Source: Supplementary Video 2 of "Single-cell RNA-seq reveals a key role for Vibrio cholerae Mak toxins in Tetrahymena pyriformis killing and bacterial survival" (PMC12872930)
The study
The authors examine how the bacterium Vibrio cholerae responds to grazing by the ciliate Tetrahymena pyriformis, using single-cell RNA sequencing of the bacteria, then deletion mutants and complemented strains tested in co-incubation with the ciliate.

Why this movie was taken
It is one of three comparable movies (wild type, ΔmakA mutant, complemented mutant). Here the bacteria are the ΔmakA mutant, which lacks one of the Mak (motility-associated killing factor) proteins. They were mixed with T. pyriformis in artificial seawater at room temperature (by the methods, about 10^8 bacteria and 10^3 ciliates per mL) and filmed after about 5 h. Single panel, phase contrast with transmitted light, no fluorescent marker. Described as real-time video; 270 frames, frame interval not given, no clock. Scale bar 25 µm.

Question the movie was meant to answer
What are the state and behaviour of T. pyriformis after about 5 h with V. cholerae lacking makA?

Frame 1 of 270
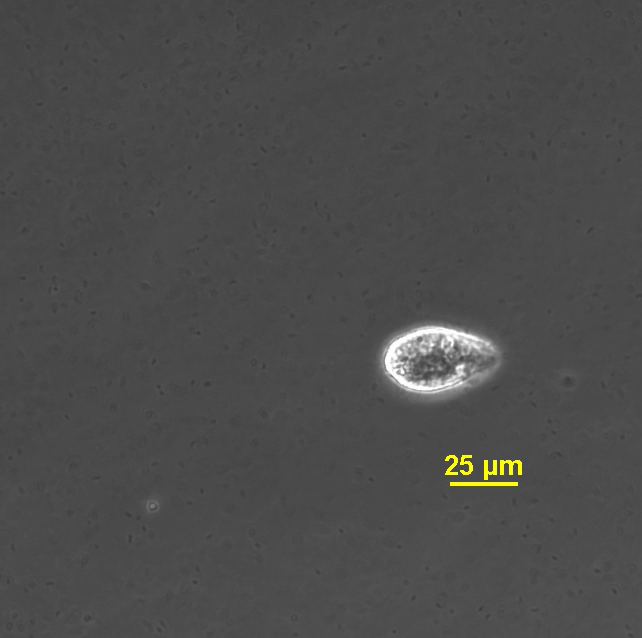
The system is a predator and its prey: one Tetrahymena pyriformis amid many Vibrio cholerae, the small dark rods scattered through the seawater. Tetrahymena normally swims with rows of beating cilia, while its oral cilia sweep bacteria into a mouth near the front. Food vacuoles bud off there, acidify, fuse with lysosomes and finally empty at the rear. Its pear shape is held by a stiff cortex of membrane sacs and microtubules, and a contractile vacuole expels excess water.

Vibrio can resist such grazing. In other work, Mak proteins are secreted partly through the flagellar channel, and MakA, with partners MakB and MakE, forms pores in membranes. The experiment asks whether a ciliate stays healthy for about 5 h when its prey lacks MakA; the wild-type and complemented movies are the needed comparison.

Here the ciliate is intact, about 43 by 24 µm, with a smooth, tapered outline and no blebs or leaking cytoplasm, so its cortex and osmotic control are probably holding. Granules and rounded compartments pack its interior; some are probably food vacuoles, but phase contrast cannot show whether they hold Vibrio. Many rods remain uneaten. One frame cannot show whether the cilia beat or the cell swims.

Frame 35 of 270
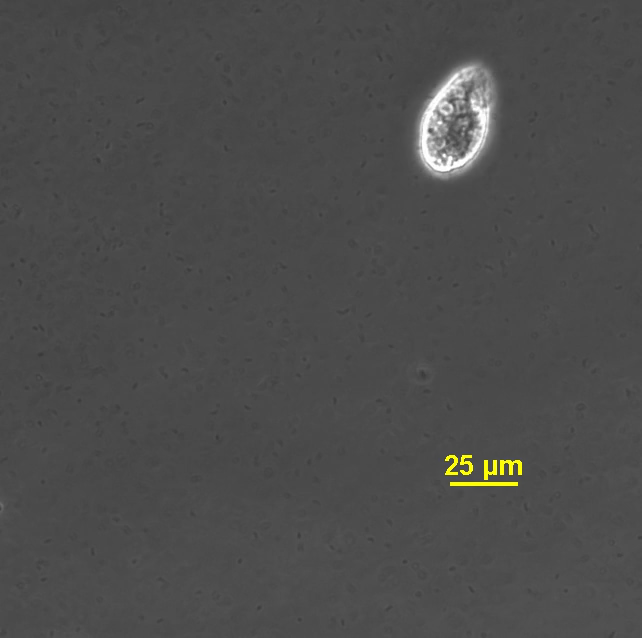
The Tetrahymena is alive and swimming under its own power. It travels narrow end first, so that end is the front. It turns roughly 60–70° from its starting heading, then gathers speed. Measured against drifting-free debris, because the stage was shifted to follow it, the cell covers about 105 µm, or two and a half body lengths. It advances about 2 µm per frame at first and about 4 µm per frame by the end.

This needs dynein-driven, coordinated ciliary beating and an ATP supply; passive flow would have carried the debris along too. The turn probably comes from uneven beating around the body, though the cilia are not resolved.

An indentation just behind the front is probably the oral apparatus, but no bacterium is seen entering it. Length and smooth outline hold while it swims, strengthening the reading of an intact cortex. After about 5 h with ΔmakA prey, this cell is not paralysed; whether MakA loss explains that requires the companion movies.

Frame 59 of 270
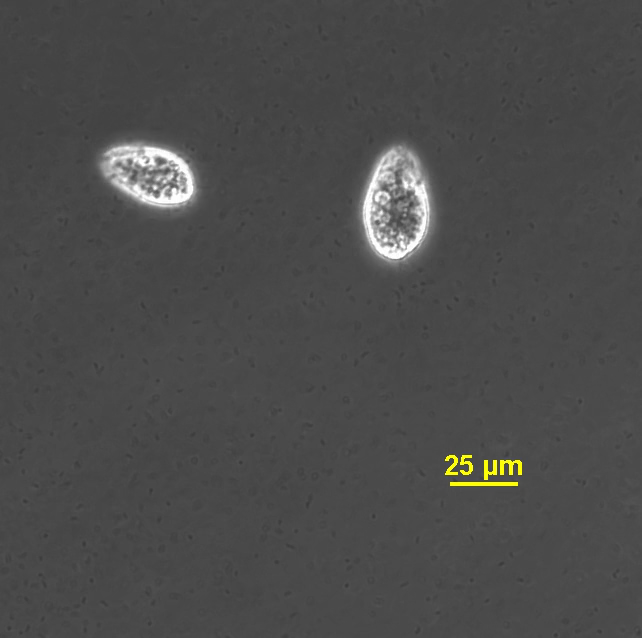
The first Tetrahymena keeps up its ciliary drive, and a second ciliate also looks healthy, so motility after about 5 h is not limited to one lucky cell. Measured against the debris until the stage shift removes it, the first cell advances about 70 µm in 16 frames, at roughly 3–5 µm per frame, and its heading swings about 25°. Its cilia must therefore still be coordinated and supplied with ATP.

The second cell is slimmer, about 37 by 18 µm. Within four frames its front end swings about 40° while it shifts about 30 µm relative to the first, most simply explained by its own swimming and steering.

Both cells keep smooth tapered outlines and granule-packed cytoplasm, without visible swelling or blebs. The first shows its probable mouth and a large round compartment on the same flanks whenever it is wholly in view. Free-swimming T. thermophila can complete one helical turn, rolling as it goes, in about 90 µm (PMC8531007). This cell has covered more than that since the start, so it is probably rolling little. It may be sliding along the glass, as T. pyriformis does on walls (PMC6284593). Feeding remains unresolved.

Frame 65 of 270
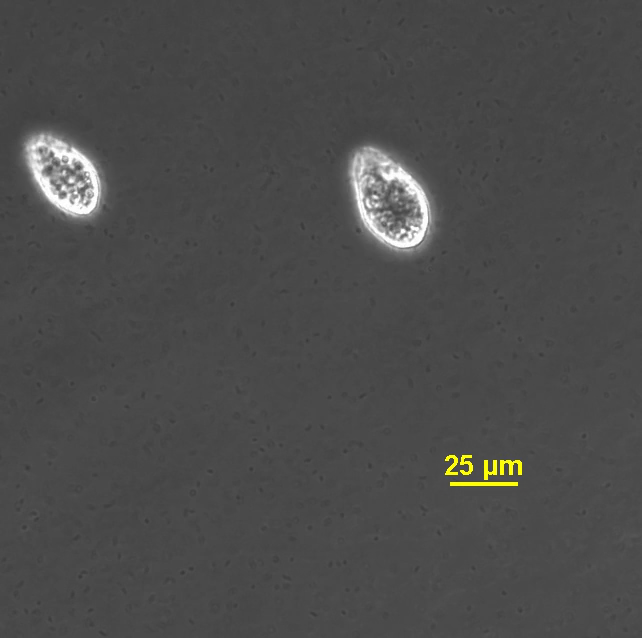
Each Tetrahymena is steering independently by adjusting its own cilia. The first cell swings its front about 27° toward the second, while the second swings about the same amount the opposite way. A shared current or a stage shift could not produce opposite rotations. The turns also come in steps: the second cell turns sharply, nearly holds its heading for four frames, then turns again, whereas the first turns mainly in the middle of the interval.

The distance between them widens from about 93 to 122 µm, so they are not simply carried together. Neither cell backs up, which argues against the calcium-triggered ciliary reversal that Tetrahymena uses to escape obstacles. Uneven beating around the body is more likely.

The second cell now shows many discrete round bodies, 2–3 µm across, probably vacuoles and granules brought into better focus rather than newly formed. Both cells keep their length and smooth outline, again with no swelling or blebs. Whether the vacuoles contain Vibrio is still unknown.

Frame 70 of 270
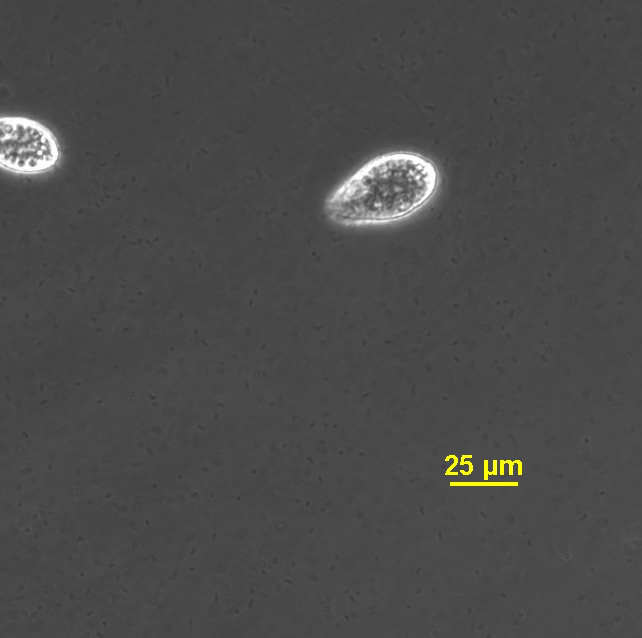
The first Tetrahymena is making its sharpest recent turn, swinging its front through about 80–85° in five frames. It starts slowly, turns fastest in the middle and slows over the last step. Such a pivot needs cilia on opposite sides to push unequally, so this cell still has fine ciliary control. Measured against the surrounding rods, forward travel drops almost to zero in mid-turn and then resumes at 2–3 µm per frame, without a measurable retreat. A mild avoiding reaction, driven by calcium entry, could include such a pivot, but the missing backward stroke favours steering.

The second cell now turns in the same sense, by only about 35°, reversing its earlier turning direction. The unequal turns still favour independent steering. It is leaving the field, so its front can no longer be judged.

The probable oral region of the first cell loses contrast late in the turn but stays on the outer flank of the pivot. The cell has therefore tilted slightly at most, without rolling over. Its length stays near 41 µm and its outline smooth, so the cortex withstands the manoeuvre. Feeding remains unresolved.

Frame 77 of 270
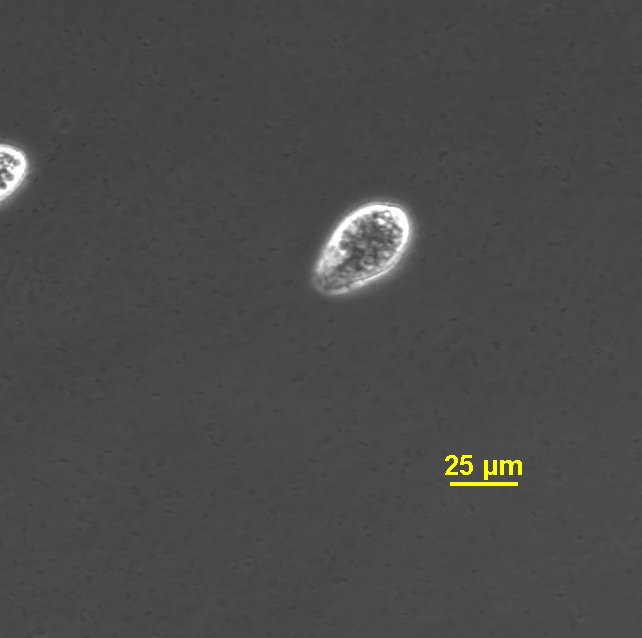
The first Tetrahymena has come out of its sharp pivot and resumed forward swimming, so its cilia have returned from unequal to more balanced pushing. Its front swings only about another 20–25°, mostly early on. The cell then advances narrow end first along its own axis, at roughly 4 µm per frame until the stage shifts again at the end. It shows no retreat after the turn, which further weakens the case for an avoiding reaction and favours ordinary steering.

A pale area behind the front, probably the oral region, is visible again and settles against one side of the body. Its earlier fading was therefore probably a change of viewing angle as the cell rolled or tilted, not loss of a structure. Length and smooth outline hold.

The second ciliate swims largely out of view. Its remaining rear end is still rounded and granule-filled, and its brief return at the end fits the stage shift, not a reversal. No uptake of Vibrio is resolved.

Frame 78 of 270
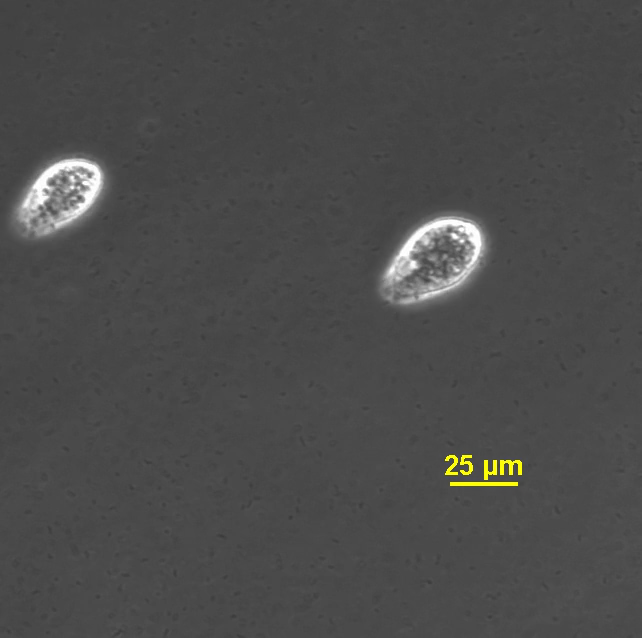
Both Tetrahymena keep swimming forward under ciliary power, and little else changes. Most of the apparent movement is another stage shift that carries the debris along. Measured against the debris, each cell still advances very roughly 5 µm toward its narrow end, similar to the earlier pace. There is no backing-up and only a few degrees of turning, so the first cell's cilia remain balanced after its pivot.

The second ciliate is now wholly in view, so its condition can be judged again: it remains slim and smooth, its cytoplasm packed with granules, without swelling or blebs. Its brief return was indeed the stage moving. Its front now points nearly parallel to the first cell's; with only two cells, which earlier turned independently, this is probably coincidence rather than a shared response.

The first cell's probable oral region stays on the same side, so no roll is evident over this single step. Feeding on Vibrio is still not resolved.

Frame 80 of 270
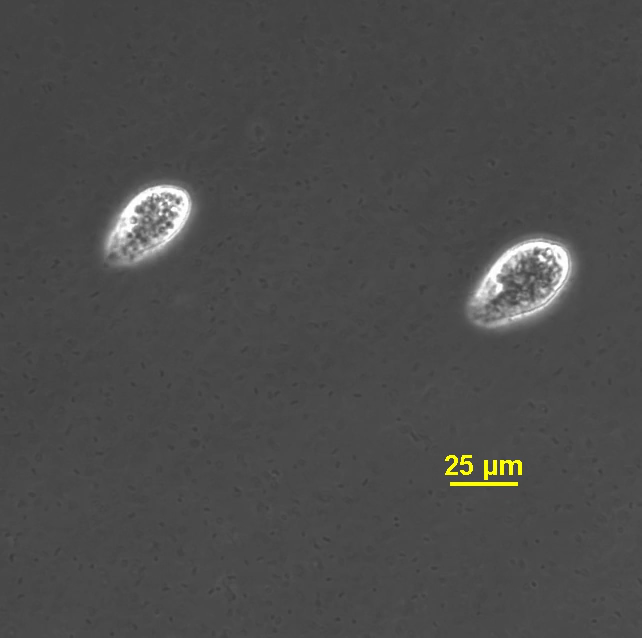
Both Tetrahymena continue steady, straight swimming, so their cilia keep producing balanced thrust after the earlier turns. Measured against debris carried along by the moving stage, each cell advances about 11–12 µm toward its narrow end in two frames. That 5–6 µm per frame matches or slightly exceeds the earlier pace, and neither cell pauses or backs up. Headings change by no more than a few degrees, and the cells stay about 140 µm apart, so they are now swimming nearly in parallel. With only two cells, this still does not show a shared response.

The first cell's probable oral region shifts slightly toward the edge of its body, probably because the cell rolls a little. The second cell's round bodies look a little clearer, which fits a change of focus or angle better than new vacuoles forming. Both outlines remain smooth and unswollen. No uptake of Vibrio is resolved.

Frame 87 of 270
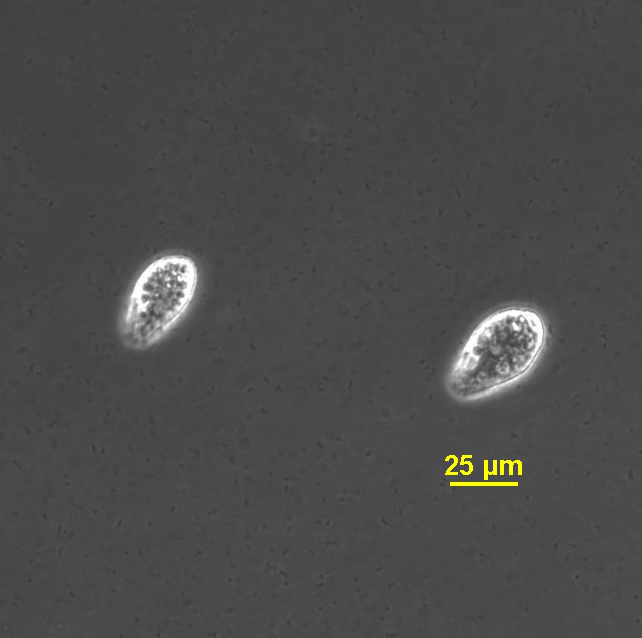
Each Tetrahymena keeps up its ciliary thrust, but the brief parallel swimming breaks down because the second cell steers and the first hardly does. The second swings its front about 15°, mostly in the first half of the interval, and then holds the new heading. The first changes by only a few degrees. Measured against debris and rods, the first advances about 40 µm and the second somewhat less in seven frames, 5–6 µm per frame, without pausing or backing up. Their paths now converge, and their separation falls from about 138 to 125 µm. This supports the view that their parallel headings were coincidence, not a shared response.

The pattern of round bodies shifts slightly in both cells, and the first cell's pale probable oral region becomes less distinct but stays on the same flank. Full rolling would have carried it across the body, so a slight tilt, a focus change or streaming of the cytoplasm fits better. Both cells keep smooth, unswollen outlines, so the cortex still looks sound. The second cell's many round bodies may include food vacuoles, but their contents and any uptake of Vibrio remain unresolved.

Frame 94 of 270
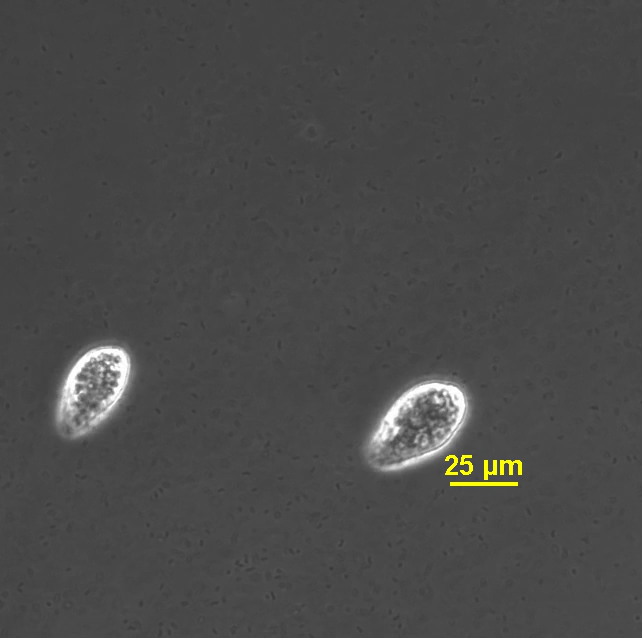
The second Tetrahymena makes a small swing that reverses, showing that its ciliary steering can change within a frame or two. Its front swings about 15–20° away from its starting heading, holds there for about three frames, then returns in roughly one frame, while it keeps moving forward. Free-swimming Tetrahymena follows a helix while its body rolls (PMC8531007), which would give a smoother wobble and a changing view. Here the hold and abrupt return, with nearly the same face in view, fit a brief change in thrust on one flank better. Contact with the glass could also nudge it.

The first cell's heading changes by less than about 10°, and its probable oral region stays on one flank, so it is not rolling over either. Against the out-of-focus specks, which move with the sample, both cells advance about 40 µm in seven frames, 5–6 µm per frame, without backing up.

Both cells remain smooth and unswollen, which argues against gross cortical or osmotic damage. The second cell's round bodies persist, but Vibrio uptake remains unresolved.

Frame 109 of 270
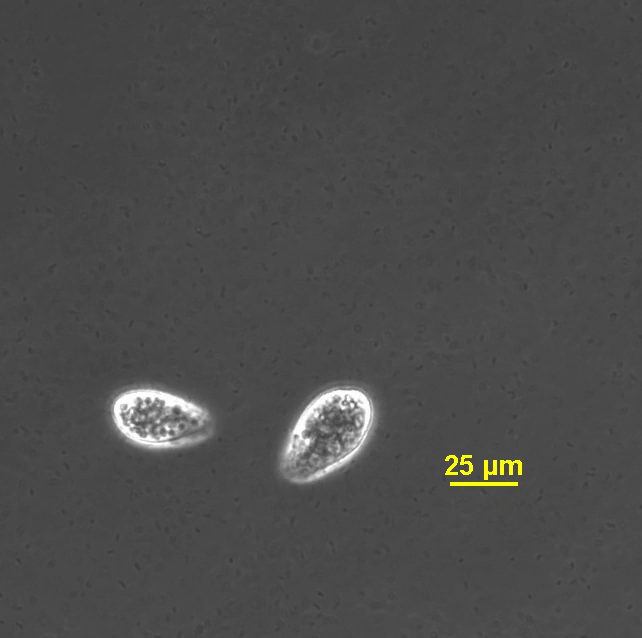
The second Tetrahymena makes a sustained turn by driving its cilia unevenly, and swings its front through about 105–110°. It turns little at first, then rotates at a fairly steady 10° or so per frame toward the first cell. It follows a forward arc at about 4 µm per frame rather than backing up, which fits steering better than a calcium-triggered avoiding reaction. Unlike its earlier swing, this turn does not reverse.

The first cell turns only about 10° in the same sense. Both advance a net 50 µm or so in 15 frames, and the first, nearly straight, averages 3–4 µm per frame, slower than before. Their separation halves to about 62 µm; without contact, an encounter by chance is the simplest reading.

The second cell now shows a dark cleft beside its front, probably the oral groove, brought into view by a tilt or partial roll. It lies on the outer flank of the turn. Its round bodies are distinct and both cells stay unswollen, but no Vibrio uptake is resolved.

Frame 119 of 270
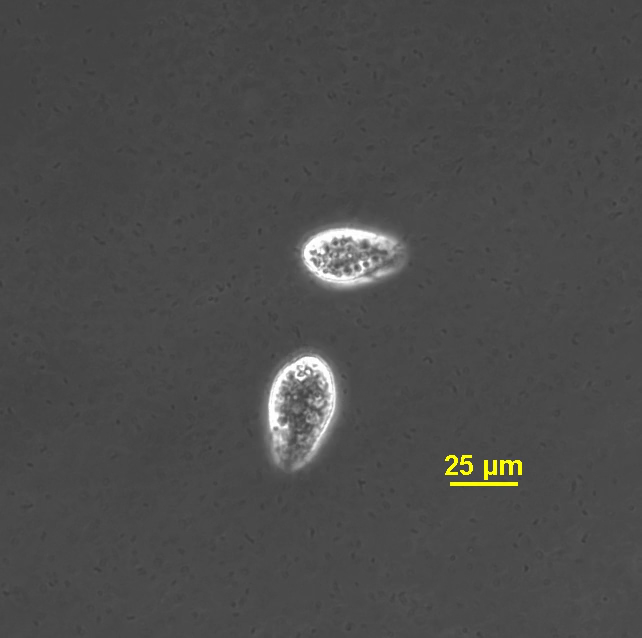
Two swimming Tetrahymena pass within a few micrometres of each other, and neither recoils. Their centres close from about 60 to 32 µm, then separate to about 60 µm again as the second cell crosses behind the first cell's rear. Cilia several micrometres long could have brushed, but these are not resolved. No backing-up or dent in the cortex appears, so this was probably a near miss too weak to trigger calcium-driven reversal.

The second cell's large turn has ended. Its front swings about 30° away from the first cell, then back by about 15°, while its probable oral groove fades and returns on the same flank. The groove never crosses to the other side in any frame, so the body is rocking through a small angle rather than rolling fully along a helix.

The first cell turns steadily by about 30°. The cells shift some 95 µm relative to each other in ten frames, so ciliary propulsion remains strong. Both stay smooth and unswollen, and Vibrio uptake is unresolved.

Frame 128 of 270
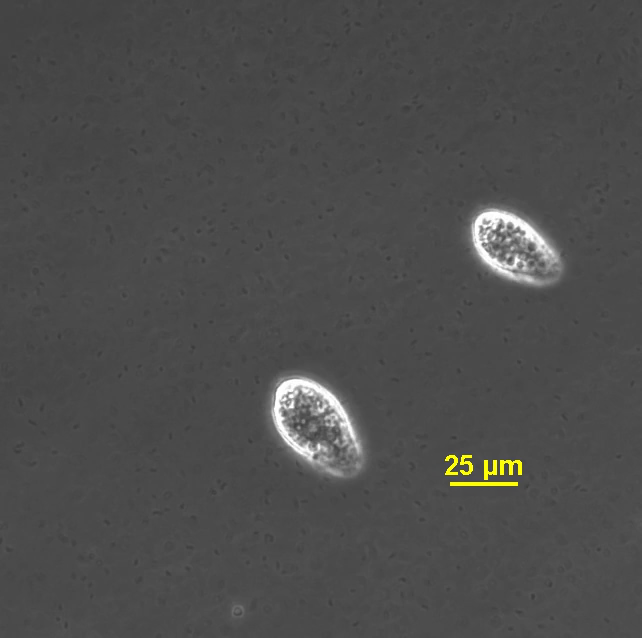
The two Tetrahymena separate after their near miss, each steering by its own ciliary thrust. The second cell swings its front about 40° within the first four frames and then roughly holds course. The first turns the opposite way by about 50°, gently at first and fastest over the last step. Opposite turns at different times argue against a shared current or a common response. Their centres move from about 60 to 98 µm apart, more slowly as their headings become similar.

The first cell's probable oral indentation stays on one flank throughout, so uneven thrust, not much rolling, probably drives its turn. The second cell's cleft also varies in contrast but stays on its one flank in every frame, which means slight rocking, not a full roll. Both cells may be held close to the glass, where T. pyriformis is known to slide (PMC6284593).

In the later frames the two advance at about 4 and 6 µm per frame respectively. Neither swells or blebs, so motility and cortex still look sound. Vibrio remain around them, and uptake is unresolved.

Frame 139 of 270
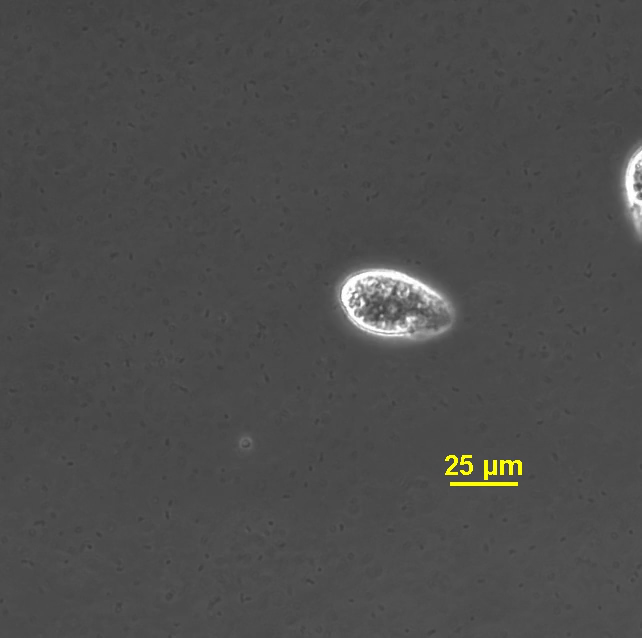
The first Tetrahymena is steering along a smooth forward arc, its ciliary thrust uneven around the body but uninterrupted. Its front swings about 40°, spread over the whole interval rather than in one sharp pivot, while it advances about 31 µm in 11 frames, measured against an out-of-focus speck. There is no backing-up, so this again looks like ordinary steering rather than an avoiding reaction.

Its probable oral indentation becomes more distinct but stays on the flank facing away from the turn. The cell has therefore probably tilted or rolled slightly without making a full turn, although stronger thrust on the oral side is only a guess.

The second cell swims at about 7 µm per frame over the first five frames, roughly twice the first cell's 3 µm, and veers 10–15° the opposite way before leaving the field. A shared current or stage shift cannot explain this difference.

The first cell remains about 42 µm long, smooth and unswollen, so its cortex still looks sound. Many Vibrio remain outside; uptake is unresolved.

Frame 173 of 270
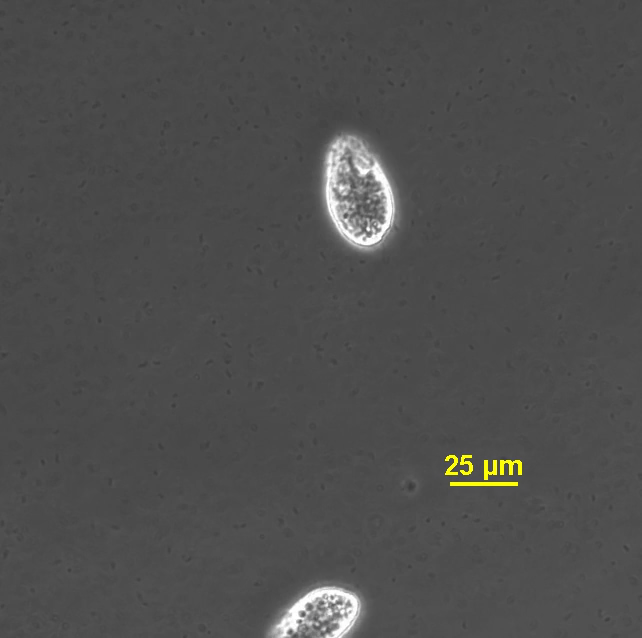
The first Tetrahymena is circling under its own power, its cilia pushing unevenly around the body. Its front swings a further 125° or so in the same sense as before, fastest after frame 162. Measured against out-of-focus specks, it slows from about 4 to 2 µm per frame as the turn tightens, without backing up. The probable oral groove stays on the outer flank throughout, apart from a slight late shift inward, so the cell is hardly rolling. In other work, rolling averages out lopsided thrust into a straight helix; without it, the same lopsidedness bends the path into a circle. Sliding near the glass could probably suppress rolling.

The second cell returns to view as the stage shifts, swims at about 5 µm per frame and turns roughly 35–40° the opposite way. The two come within about 60 µm, then separate beyond 150 µm. Both remain smooth and unswollen, full of round bodies. Those in the second are especially distinct, but whether they hold Vibrio is unresolved.

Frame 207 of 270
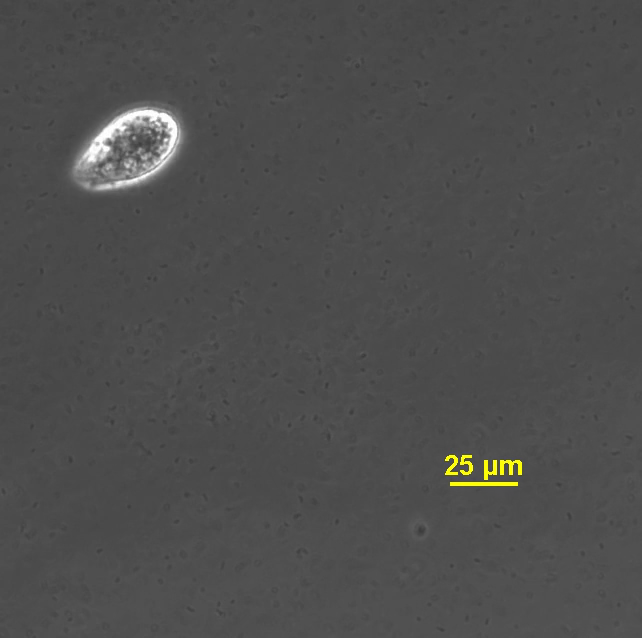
The first Tetrahymena keeps circling because its cilia still push unevenly around the body. Its front swings another 105–110° in the same sense, making nearly three-quarters of a circle since frame 128. The turn almost pauses at first, is fastest around frames 184–201, then eases. Against an out-of-focus speck, its pace recovers from about 2 to roughly 4 µm per frame, so the earlier slowing was not lasting exhaustion. Where visible, the oral region stays on the outer flank, which further supports little rolling. The cell remains about 42 µm long, smooth and unswollen.

The second Tetrahymena swims away, its front veering the opposite way before it leaves the field. From about frame 183 to 196, a rounded body roughly 8 µm wide lies against its flank. It travels with the cell but slips back, from about 22 to 30 µm behind the front between frames 189 and 195. Such slip favours debris or egested material carried in the ciliary flow over a bleb, which should stay fixed to the cortex. The cropped view cannot settle this, so I hold this cell's intact surface a little less firmly. Vibrio uptake remains unresolved.

